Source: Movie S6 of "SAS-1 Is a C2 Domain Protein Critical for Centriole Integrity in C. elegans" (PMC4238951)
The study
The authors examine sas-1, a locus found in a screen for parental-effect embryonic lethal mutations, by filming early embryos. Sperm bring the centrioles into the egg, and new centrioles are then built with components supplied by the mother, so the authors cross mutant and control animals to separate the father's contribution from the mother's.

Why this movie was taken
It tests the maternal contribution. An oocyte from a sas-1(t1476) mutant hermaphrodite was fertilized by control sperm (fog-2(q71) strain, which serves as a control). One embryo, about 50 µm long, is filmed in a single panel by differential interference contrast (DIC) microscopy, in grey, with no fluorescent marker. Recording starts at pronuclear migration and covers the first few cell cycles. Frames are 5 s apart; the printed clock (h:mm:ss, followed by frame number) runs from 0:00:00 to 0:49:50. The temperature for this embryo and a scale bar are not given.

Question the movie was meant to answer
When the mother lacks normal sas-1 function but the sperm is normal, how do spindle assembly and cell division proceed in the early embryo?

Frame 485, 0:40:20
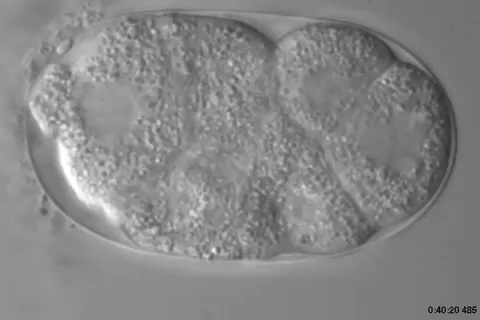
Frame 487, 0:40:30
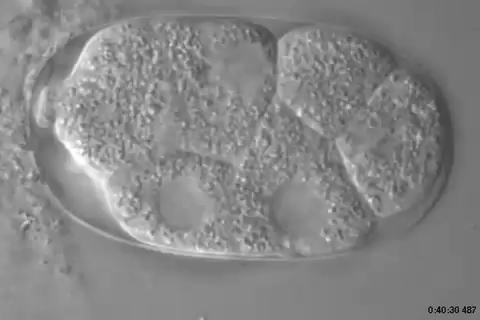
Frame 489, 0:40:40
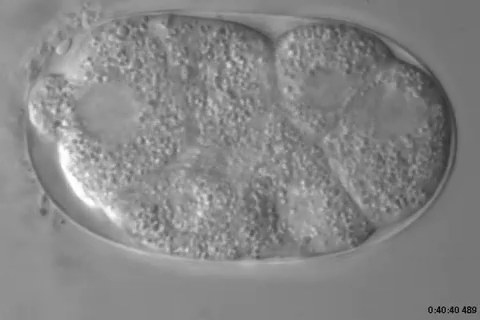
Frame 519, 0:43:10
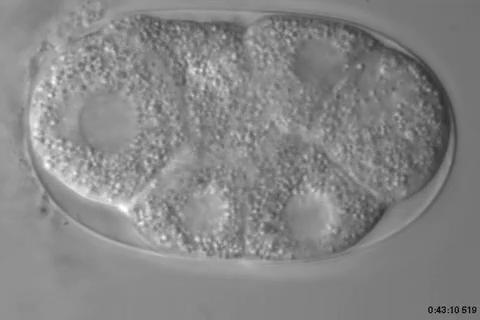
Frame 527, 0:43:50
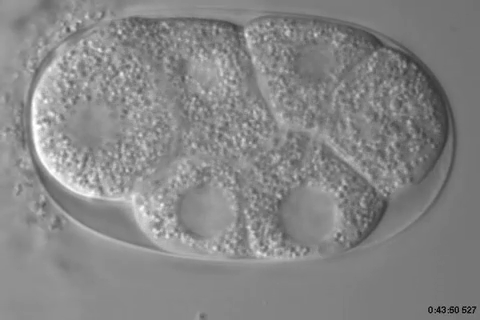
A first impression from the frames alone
P2 alone fails to cleave and keeps one ragged clearing while its sister EMS divided on time. Frames show P2's clear area losing its smooth margin from about 41:05 and staying ragged to 49:50, with no lasting pair of poles and no furrow. EMS, from the same mother cell, had already divided. From established knowledge, spindle bipolarity at this stage needs a stable centriole pair, and half of the four-cell blastomeres should rely on centrioles built in mutant cytoplasm. I infer that P2 received a mutant-built centriole that was lost or could not duplicate, giving a monopolar spindle, while EMS inherited the surviving paternal one. A failure restricted to one sister would reveal which sister got the paternal centriole. A strongly tilted bipolar spindle is still possible.

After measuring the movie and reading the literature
Germline precursor P2 stalls in mitosis, uncleaved
In one worm embryo with a sas-1 mutant mother and normal sperm, the germline precursor P2 enters mitosis but does not divide for at least 9 minutes although its sister EMS divides, an outcome the source paper already plots and explains by loss of centrioles built in mutant egg cytoplasm.

What cannot be tested comes first: this movie is one embryo, one focal plane and no marker, so spindle poles, paternal centrioles and checkpoint activity cannot be scored.

Sperm bring two normal centrioles into this egg, and later ones are built in sas-1 mutant cytoplasm. The reader noticed that P2, the germline precursor, does not divide while its sister EMS does. That holds, for 1 of 1 P2. EMS loses its nucleus at about frame 420, elongates and furrows at about 446-450. P2's round clearing turns ragged at about 485-491, with a few frames blurred by focus changes. Over the next 9 min no smooth nucleus returns and no furrow forms. In the wild-type movie P2 furrows about 2-2.5 min after EMS. An anterior AB-lineage cell in the same embryo builds a two-pole spindle and cleaves in the last minutes, so the embryo has not stopped. The fourth cell type, ABp, cannot be scored in this plane, so failure is shown relative to EMS and ABa only.

P2's clearing also swings over about 60 pixels, far more than the wild-type P2 or a neighbouring nucleus. The autocorrelation peaks at about 80 s and beats random-walk-like surrogates, but a spectral test did not (p = 0.28), the trace holds under four cycles, and the larger monopolar cell of Movie S3 shows no clear swing. One dominant clearing with radiating granule lines suggests a single aster; two patches at times leave a tripolar spindle possible.

The interpretation is sound in outline but not new. The paper scored 40 movies of such crosses, and Fig. 3G has a band with P2 failing and EMS dividing. Its model says cells holding a paternal centriole divide normally and others fail some of the time. The authors did essentially the proposed test: in 0 of 8 embryos did an abnormal cell hold a paternal centriole. Fig. S7 draws this scheme, and Fig. S6 shows tripolar spindles at the four-cell stage after maternal RNAi. A later paper finds that sperm centrioles reach EMS or P2 at random, so a P2 failure reveals no fixed rule. That EMS held the paternal centriole here is inference.

I did not find P2's mitotic duration or swinging in the passages read. The long stall would fit the stronger germline checkpoint reported in P1, but it was not tested. Overall: a real event, already plotted and explained in its source.

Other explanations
1. Tripolar or multipolar spindle (about 15%). For: tripolar figures are common in this cross (Fig. 3J) and in sas-1 RNAi four-cell embryos (Fig. S6C); two patches at times. Against: no furrow, one clearing mostly dominant.
2. Bipolar but tilted along the optical axis, or delayed (about 12%). For: one plane only; movie ends with P2 uncleaved; ABp shows that a division can be unreadable in this plane. Against: wild-type P2 and this embryo's EMS take a little over 2 min from loss of the nucleus to furrow, and P2's outline never pinches.
3. Unhealthy embryo or light damage (about 4%). Against: AB-lineage bipolar division at the same time.
4. Misnamed cell or hidden division (about 4%). Against: continuous lineage and a single P2 outline to frame 600.
Focus change explains isolated frames (484-488, 520, 528) but not the 9 min.

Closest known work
PMC4238951 (source, opened), nearest: same cross, same P2-only class plotted, same explanation, tested with GFP-SAS-6 sperm. What is left: P2's mitotic duration and the swinging clearing, in one embryo.
PMC10158834 (opened): marked sperm centrioles reach EMS or P2 with indistinguishable frequency (n = 246 four-cell embryos), so no fixed sister gets the paternal centriole.
PMC13104992 (opened, preprint): germline cells have a stronger spindle checkpoint than somatic ones; tested with zyg-1 RNAi in AB and P1, not in P2 of sas-1 crosses.
PMC12141670 (abstract only): SSNA-1 acts with SAS-1 in centriole integrity.
Gerhold 2018 (PMC6014101) and Galli & Morgan 2016 (PMC4748171) could not be opened.

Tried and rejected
Repeated frames: none; focus jumps: several. First tracking had a failed wild-type control and an edge-distorted neighbour; redone with tighter masks, wild type then stable except at 486-497. Spectral-share test of the period not significant (p = 0.28); autocorrelation test significant but post hoc. Movie S3's monopolar cell shows no clear swing, which speaks against a general property of monopolar spindles, though that cell is far larger. "P2 alone" of four was dropped because ABp is unreadable. A search for swinging monoasters found no direct match, a weak negative.

